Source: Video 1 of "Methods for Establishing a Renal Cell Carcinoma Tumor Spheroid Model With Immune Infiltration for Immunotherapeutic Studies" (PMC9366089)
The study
The authors set up methods to grow human clear cell renal cell carcinoma cells as 3D spheroids, add blood immune cells (PBMCs) to them, and test anti-PD-1 antibodies in a live-imaging spheroid killing assay.

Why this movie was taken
It is one of a set of videos, one per condition of that assay. Each spheroid was made from 10,000 RCC7 cells in a cell-repellent round-bottom well and was 2 days old at the start. Conditions were no PBMCs, non-activated PBMCs or IL-15-activated PBMCs, with nivolumab, pembrolizumab or no antibody. The file has no descriptive caption; from the file order and the first frame it is probably a spheroid cultured without PBMCs, but this and the antibody treatment are not certain. Single panel: 4x brightfield (grey), with propidium iodide (red, marks dead cells) overlaid in this assay after background correction. Images were taken about every 2 h; the printed clock runs from 0 to 5 d 14 h. No scale bar.

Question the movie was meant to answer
What happens to the spheroid's shape, size, appearance and propidium iodide signal over time in this condition?

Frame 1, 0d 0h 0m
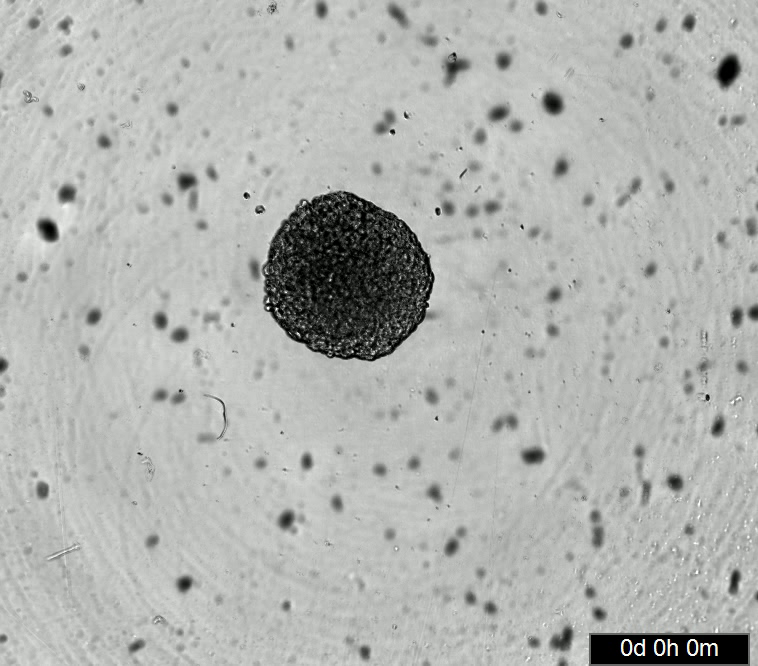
The RCC7 kidney carcinoma cells have already built a single cohesive microtissue: denied a surface to grip in the cell-repellent well, they have held onto one another instead. In other spheroid systems, cadherin junctions, integrin-bound matrix and actomyosin tension pull loose aggregates into compact balls, and that is probably how this one formed over its two days in culture. Such tissues receive oxygen and nutrients only by diffusion from the medium, so rim cells are usually better supplied than core cells. The assay asks whether PBMCs, with or without PD-1 blockade, can kill the tumour cells; propidium iodide reports death because it enters and binds nucleic acids only once the plasma membrane fails.

At the start, the spheroid is nearly round and sharply bounded, with single rounded cells distinguishable along its slightly bumpy edge and only a few loose cells or fragments nearby. Its dark centre mostly reflects light lost through thick, packed tissue, so it is not evidence of necrosis. No propidium iodide signal is visible, suggesting little membrane rupture, although dye may reach the core slowly and weak signal may be lost in background correction. No layer of small lymphocyte-like cells surrounds it, consistent with a culture lacking PBMCs.

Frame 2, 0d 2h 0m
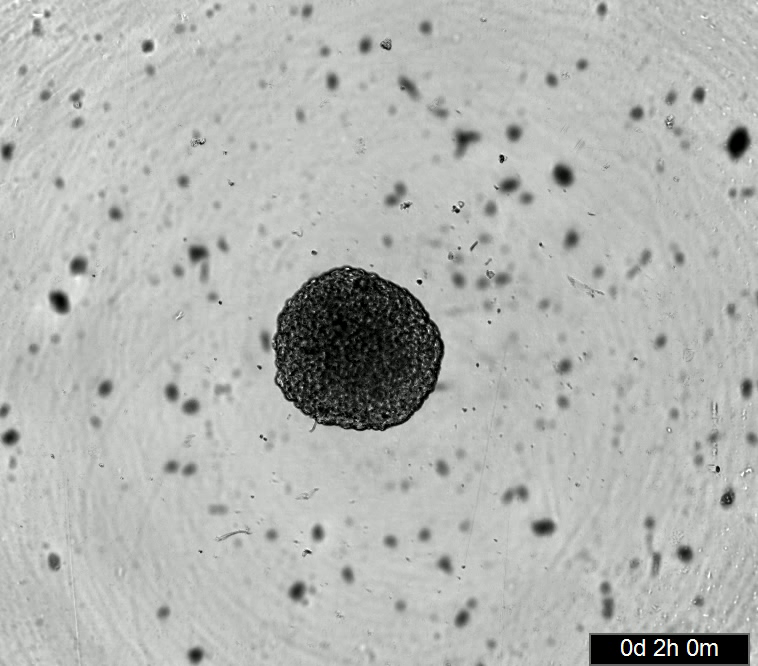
The RCC7 spheroid holds together as one stable microtissue through the first two hours, with no measurable growth and no sign of break-up. Its diameter stays essentially the same and its outline remains nearly round; its apparent change of place is a shift of the whole field, not tissue migration. Two hours is short compared with a typical tumour cell cycle, so even proliferating rim cells would add little volume by now.

The rim looks slightly smoother, with fewer rounded cells standing out from its edge. Surface cells may be pulling tighter against their neighbours, or a few weakly held ones may have come off, but a small rotation or focus change could give the same look. The loose particles nearby have rearranged without gathering on the tissue, so they look like drifting debris rather than immune cells homing in.

Propidium iodide signal is still absent, so there is no detectable burst of membrane rupture.

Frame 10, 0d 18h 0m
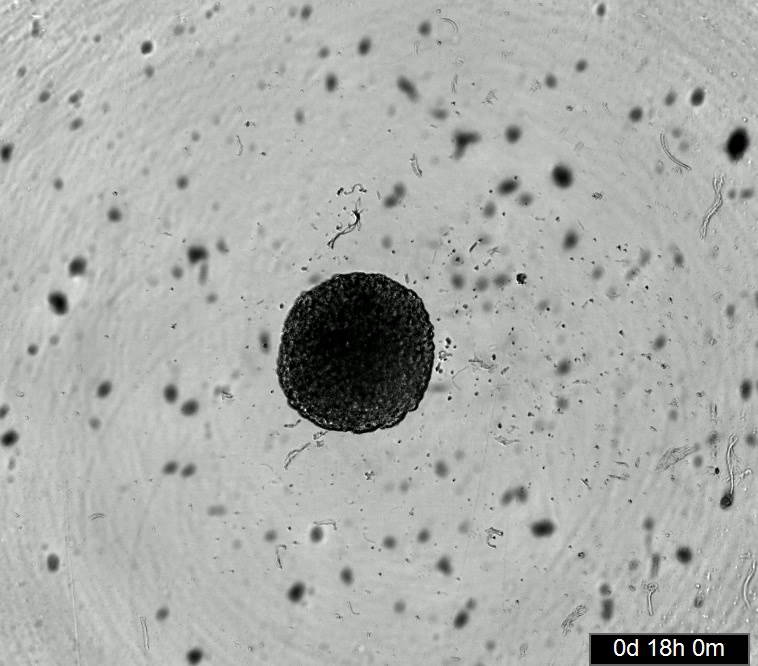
The RCC7 spheroid is compacting rather than growing: its projected area falls about 7% by 18 h, slowly over the first 8 h (under 2%) and mostly between about 10 and 18 h. Cells are probably enlarging their shared contacts while cortical actomyosin tension squeezes out the spaces between them. The centre darkens strongly, as denser or taller tissue would, so neither necrosis nor net cell loss need be invoked, though some loss could contribute.

The tissue also turns as one body. Its rim pattern and outline match from one time point to the next only after rotation by about 35 to 55 degrees, sometimes one way and sometimes back, until about 12 h; the turning then becomes small. Firm cell-cell contacts keep the pattern intact, while the repellent well offers little grip. Cell crawling, fluid or plate movement could drive it. The rounded cells that appear and vanish at the edge may therefore partly be carried round rather than newly rounding up.

Small particles have accumulated mainly along one flank; they may be shed cells or settling debris, and they form no layer on the tissue. Propidium iodide remains undetectable, so compaction has proceeded without visible widespread membrane rupture.

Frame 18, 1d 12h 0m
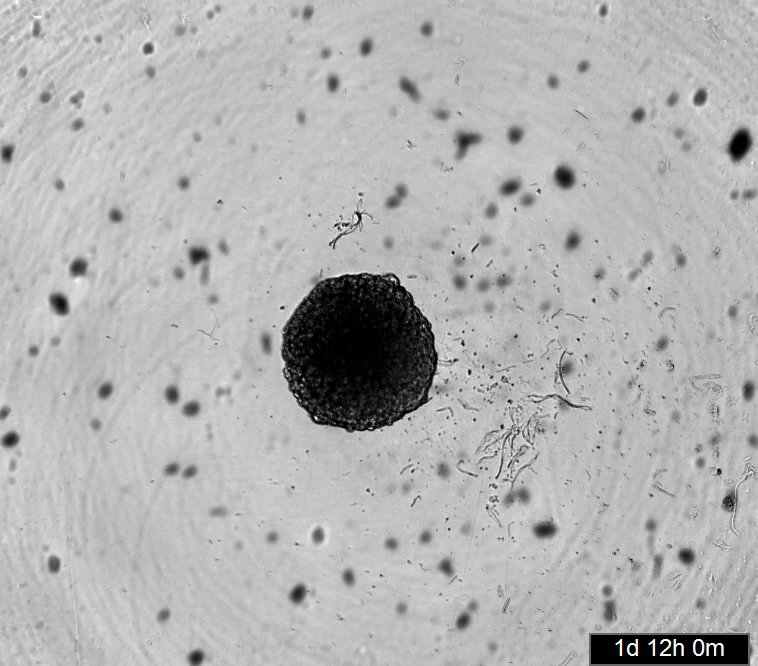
The RCC7 spheroid is still compacting, though more slowly: projected area falls a further 5% or so between 18 h and 1d 12h, after about 7% in the first 18 h. Cell adhesion and cortical tension are probably nearing balance with the tissue's resistance to further squeezing. Any division at the rim is not yet producing net expansion, or is offset by cell loss or continued packing. The core goes on darkening, which fits denser or taller tissue but cannot reveal how its cells are faring.

From about 24 h the smooth rim becomes bumpier and slightly angular. Its bulges change place mainly because the whole tissue turns: small back-and-forth turns at first, then about 51 and 36 degrees one way by 1d 10h and 30 degrees back by 1d 12h. When that turning is undone, the same corners line up, so they are lasting surface features. Whether they are rounded, blebbing or loosely held cells, brightfield at this scale cannot tell.

Fibrous strands gather beside the spheroid by drifting in and tangling, so they are probably settling debris rather than invading cells. Propidium iodide remains undetectable, and no immune-like layer has formed.

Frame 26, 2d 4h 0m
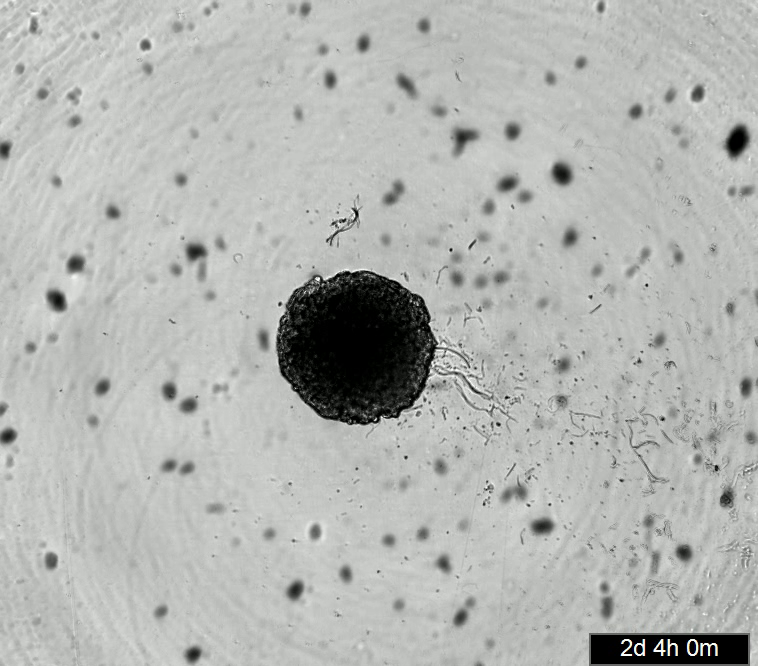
The RCC7 spheroid holds its projected area to within about 1% for another 16 h, so compaction has now levelled off. Its width and height shift by about 3% in opposite directions, as a slightly angular body would show on turning. Any proliferation at the rim is still not expanding the tissue, perhaps because it is slow or is balanced by loss and tighter packing.

It turns as one body by about 42 degrees from 1d 12h to 1d 14h and a further 13 degrees by 1d 16h. After that it is nearly still, apart from one turn of about 12 degrees by 2d 0h. The opaque core reaches closer to the edge. Cells there are probably packing more densely or the tissue is thickening, though a slight roll would also bring a thicker part into the light path. Rim cells remain knobbly, with one bright, rounded cell now standing out, possibly dividing or detaching.

The strands now touching one flank are not outgrowths: they lay apart from the spheroid at first, drifted against it by about 1d 18h and kept rearranging. Propidium iodide is still undetectable, so neither this contact nor the darkening comes with visible membrane rupture.

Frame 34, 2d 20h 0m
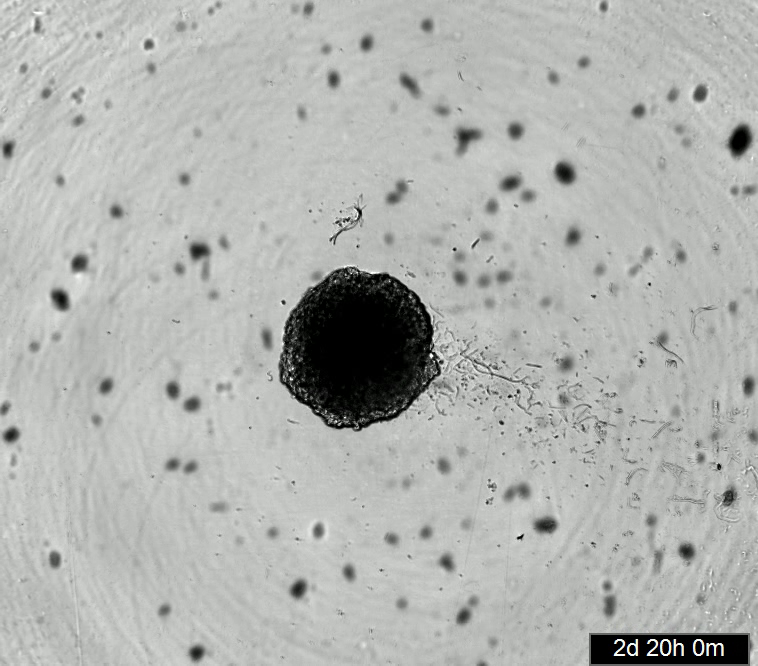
The RCC7 spheroid turns as one body while its surface loosens into shallow lobes. A paler, granular patch of cells near the top of the rim travels down one flank, while another lobe and a notched bulge shift round the edge in the same sense. The net turn is about 70 degrees in 16 h, made in uneven steps with brief pauses or slight reversals; the largest, about 24 degrees, falls between 2d 14h and 2d 16h. Junctions probably hold the cells together while the repellent well offers little grip. Collective crawling or passive rolling by fluid or plate movement could drive it.

The lobes now leave a looser, granular fringe around the dark core, perhaps where surface cells are proliferating, rounding or loosening. The spheroid is about 5% taller with nearly unchanged width, but its projected area is only about 1% larger, so turning of a lobed body explains most of the change in height.

The long strands lose contact and break up or disperse without damaging the rim, supporting debris over outgrowth. Propidium iodide remains undetectable, so loosening has not brought visible widespread membrane rupture.

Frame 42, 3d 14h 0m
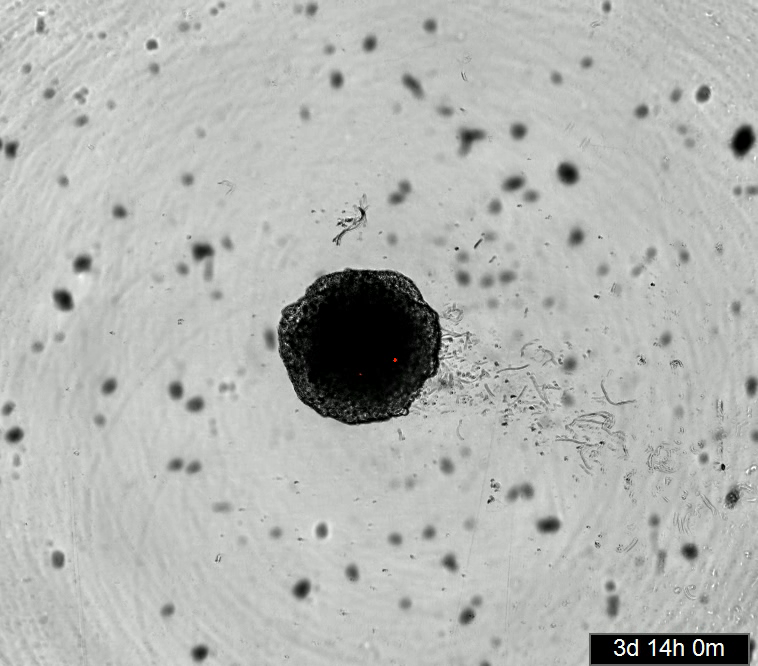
The RCC7 spheroid gives its first clear propidium iodide signal, so a cell or two has probably lost membrane integrity. Two tiny spots appear over the dark core at 3d 14h; before them there was only one barely detectable speck, elsewhere over the core, at 3d 12h. They could mark ordinary turnover, or cells stressed by limited oxygen and nutrients, but a projected image cannot tell deep cells from surface cells above or below them. With no immune-like layer on the tissue, nothing points to PBMC killing.

The tissue reverses its turning: the granular patch and notched bulge swing back by about 40 degrees by 3d 2h, forward 15 by 3d 4h and back 18 by 3d 6h, and are then almost still until 3d 14h. Rocking to and fro fits a cohesive mass that is nudged or tugged from varying sides better than one driven steadily one way. The rim's paler fringe becomes broader and more continuous, probably a looser outer shell around denser tissue.

Projected area is only about 1-2% larger than at 2d 20h and roughly 4% above its smallest value at 2d 6h. That hints at slow re-expansion, although shell loosening could account for it.

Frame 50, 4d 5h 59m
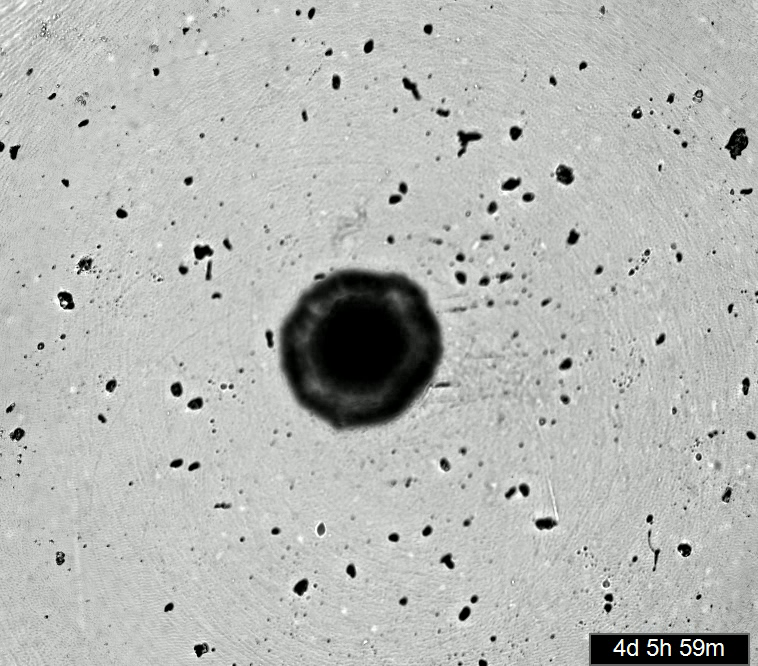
The RCC7 spheroid stays one cohesive tissue that rocks to and fro with its dead cells held inside it. Between 3d 14h and 3d 16h both propidium iodide spots swing round with the rim by about 12 to 16 degrees, as expected if ruptured cells remain embedded. The brighter spot persists and a third, faint one appears, so lasting membrane rupture in a few cells is more likely than chance noise. The tissue then turns back by about 35 degrees by 3d 22h and reverses again by about 25 degrees by 4d 5h 59m.

Death is still sparse while it can be followed. From 3d 18h the focus lies in another plane and the propidium iodide signal falls to the limit of detection; that does not show recovery or clearance, because defocus would spread such tiny signals below detection. The same focus change creates the pale ring inside the dark rim and hides the loose shell and strands, so none of these reports tissue reorganisation. The corners of the outline move because the whole tissue turns.

The width is unchanged and the roughly 3% greater height is within the uncertainty of a blurred edge, so growth cannot be judged here. The sharpened specks hold fixed positions away from the tissue, so they are not immune cells arriving.

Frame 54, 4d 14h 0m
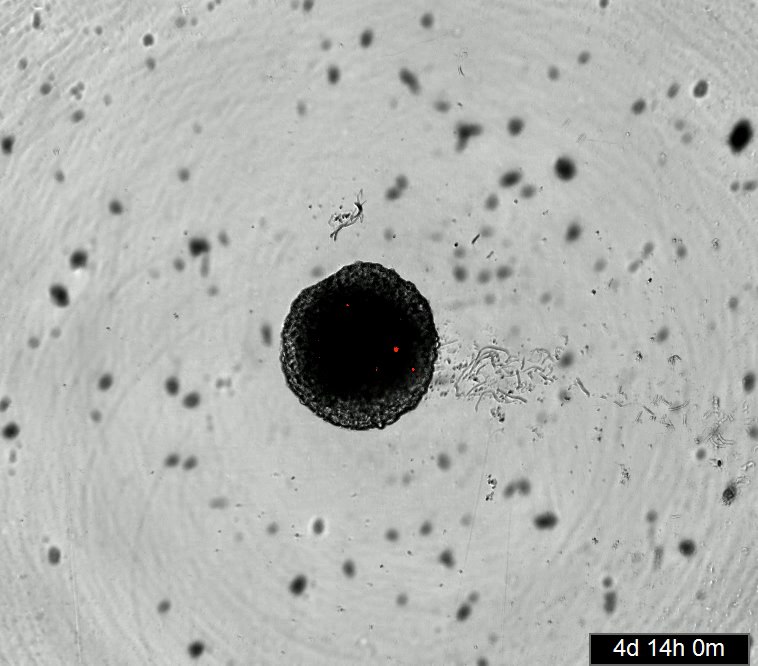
The RCC7 spheroid is turning again as a connected tissue, and its few dying cells act as tracers. After a small turn the other way by 4d 8h, it swings round by about 40 degrees by 4d 12h and a further 8 to 10 degrees by 4d 14h. In this last step the propidium iodide spots on opposite sides shift in one rotational sense by the same angle as the rim, as expected if dead cells are held within a cohesive mass. Spots at 4d 8h fit the same direction, though identities across the defocused 4d 10h are less certain.

Death remains sparse: about three clear spots at 4d 8h, five at 4d 12h and three plus fainter ones now. That exceeds the first pair at 3d 14h, but the flicker cannot establish a rate. Ordinary turnover or diffusion-limited stress remain plausible; dense tissue may hide deeper death.

The granular shell reappears with focus, supporting the defocus explanation. With the edge sharp again, projected area is about 3 to 4% above its value at 3d 14h to 3d 16h, so slow re-expansion is becoming likelier, by cell growth, division or a loosening shell. The body is also slightly oval. Strands gather beside it without breaching the rim, and no immune-like layer forms.

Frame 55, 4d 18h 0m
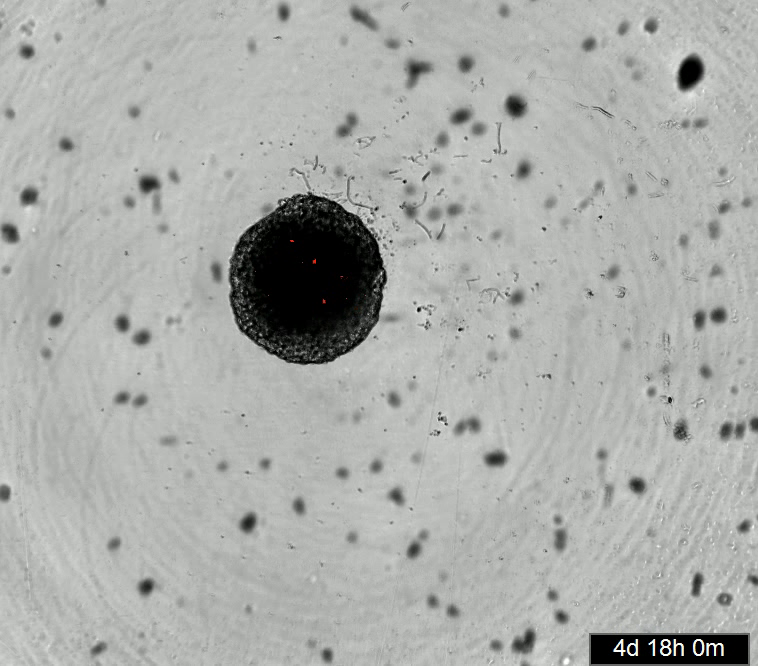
The RCC7 spheroid keeps turning slowly as one connected tissue while death stays sparse. Several propidium iodide spots on different sides move round in one sense by roughly 3 to 8 degrees over 4 h, in step with the rim, nearly keeping their spacing. The dead cells are therefore probably still held in place by living neighbours and matrix. This turn is slower than in the last 2 h.

One fairly bright spot appears near the middle of the core with no clear forerunner, probably a newly ruptured cell or one turned into a detectable plane. The previously brightest cell and another near it dim, while one deeper in the projection brightens. Small focus changes, or loss of nucleic acid from dead cells, could explain this, so four clear spots instead of three is not a trend.

Size changes by less than about 1%, too little to judge growth over 4 h. The strands are swept to a different flank, and a tuft of strands that had lain still beside the tissue for days is dispersed, just as the whole well shifts in view. Plate handling probably stirred the medium, yet the spheroid keeps its place in the well and its rim stays intact. No immune-like layer forms.

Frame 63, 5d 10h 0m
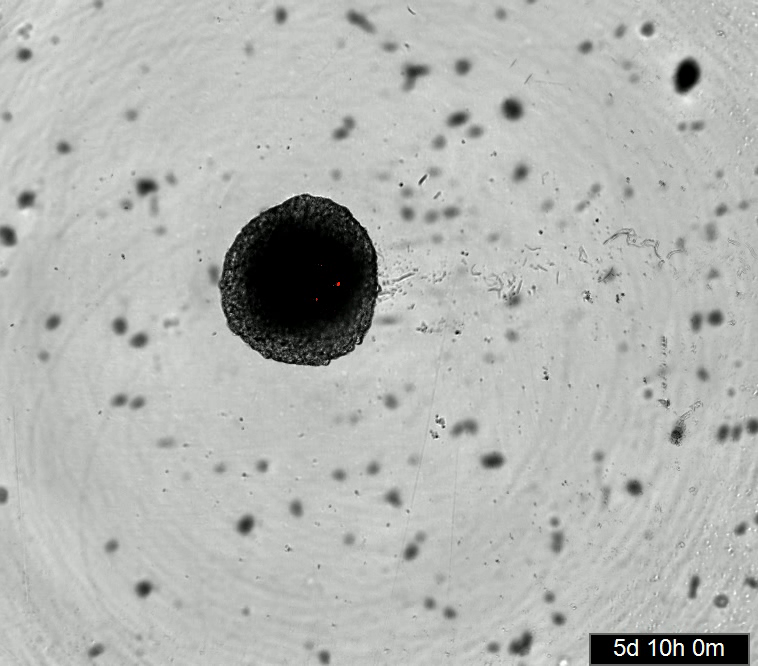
The RCC7 spheroid slowly enlarges while scattered single cells die, with no spreading wave of killing. Projected area rises about 3% over 16 h, mostly as width at nearly constant height. Division at the rim, swelling or continued loosening of the shell could each do this.

Propidium iodide marks about six spots at 4d 20h, then mostly two or three clear ones, with several fainter at 5d 4h. Disappearance is not recovery; turning out of focus, weak signal lost to background correction, or nucleic acid breakdown could each hide a dead cell. One bright spot persists from 5d 2h, so a dead cell is probably retained in the tissue. Two spots and the rim show that the tissue reverses: it turns about 30 degrees the earlier way between 4d 22h and 5d 2h, then roughly 25 to 30 degrees back by 5d 8h, before nearly stopping. It also slides about 6% of its diameter across the well by 5d 0h and returns by 5d 2h.

Rounded surface cells stand out most at 5d 2h to 5d 4h, perhaps dividing, blebbing or loosening, then become less prominent. The strands drift round to another flank while the tissue turns against them, so they do not simply share one rotating flow. No immune-like layer forms.

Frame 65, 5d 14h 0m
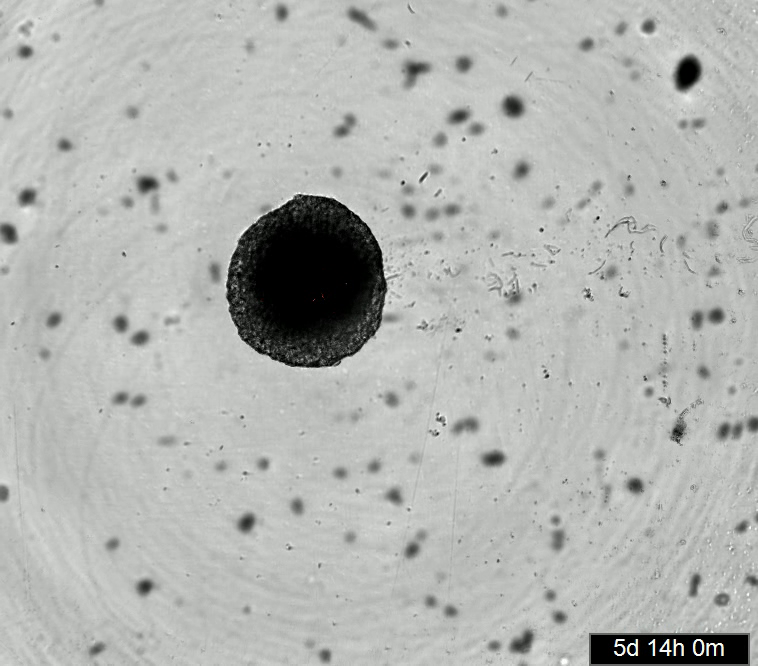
The RCC7 spheroid ends the recording as an intact, compact tissue that moves as a unit, with only sparse detectable death. By 5d 12h it shifts by about 4% of its diameter toward the strand-covered flank while fixed well marks barely move. This is real displacement, but it only undoes a similar slide the other way in the 2 h before, so it is a wobble rather than directed travel. The matching propidium iodide spots and the rim show little turning. Passive drift or crawling by rim cells could cause the slide.

Propidium iodide rises from about three spots to six or seven at 5d 12h, including spots on the opposite side of the core, then falls to three faint ones. Two match earlier dead cells that have dimmed in place, so small focus or signal changes probably explain much of the swing; it gives no death rate.

Projected area gains another 1% or so, completing a slow rise of about 13% from its minimum near 2d 6h and bringing the spheroid back to within 2% of its starting area. Growth, or loosening of the outer shell, has therefore probably outpaced packing and loss since then. No immune-like layer forms, consistent with a culture lacking PBMCs, although hidden core death remains possible.

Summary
RCC7 kidney carcinoma cells, unable to grip the repellent well, hold onto one another and behave as one microtissue. Adhesion and actomyosin tension probably drive its early compaction: projected area falls about 7% by 18 h, 11% by 1d 12h and 13% by its minimum near 2d 6h (about 7% in diameter). The core darkens as light passes through denser or thicker tissue. From about 2d 14h the surface loosens into lobes, and a paler granular shell surrounds the dark core by 3d 14h. The tissue then re-expands slowly, by about 13% in area, ending within 2% of its starting size. Growth at the rim or shell loosening could explain this.

Almost throughout, the tissue also turns as a unit, to and fro, by up to about 50 degrees between images. Rim pattern, outline and later dead cells all turn together. Propidium iodide first clearly marks one or two ruptured cells at 3d 14h and stays sparse and fluctuating to the end.

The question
The movie answers this largely. Shape: the spheroid stays cohesive and nearly round, becoming slightly taller than wide by 4d 14h and 5d 14h. Size falls until about 2d 6h and then slowly recovers, though projection cannot separate growth from flattening or loosening. Appearance changes from a fairly even tissue to a dark core with a granular shell (3d 14h onward). Propidium iodide is undetectable until 3d 12h to 3d 14h, then marks only a few spots, at most six or seven at 5d 12h. Hidden core death remains possible.

No PBMC layer forms. Videos 2 and 3 of the set show carpets of small cells round the spheroid and far more propidium iodide, while Videos 4 and 7, also without such cells, compact and show only sparse spots. That makes a no-PBMC condition very likely; the antibody cannot be told. Re-expansion varies: Video 4 recovers about 12% in area from its minimum, Video 7 only a few percent.

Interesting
The spheroid rocks as a unit. The net turn is mostly one way until about 2d 20h, with repeated reversals before and after. I am sure of the turning, unsure of its cause: rim cells might crawl collectively, or fluid and plate movement might nudge a loosely held ball. With 2 h between images the path in between is unknown. Inhibiting myosin or integrins, with faster imaging and inert beads in the well, would separate these.

A granular shell forms around a dark core while area recovers. It could be a proliferating or loosening rim around packed, oxygen-limited cells. The layering is clear, apart from defocused frames; its meaning is a guess. Sections stained for Ki-67, a hypoxia probe and cleaved caspase-3 would test it. RCC7 is reported to retain VHL and to lack HIF-2α in ordinary culture (PMC13031655), so HIF targets, unreliable in VHL-null kidney cancers, could be informative here.

Strands and particles collect persistently beside one flank, in this well and in Videos 4 and 7. They are probably drifting debris, possibly shed matrix or cell remnants; contamination is not excluded. They were rearranged when the well shifted in view between 4d 14h and 4d 18h. I am confident they gather, not of their identity. Cell-free control wells, and collagen, fibronectin and DNA stains, would help.

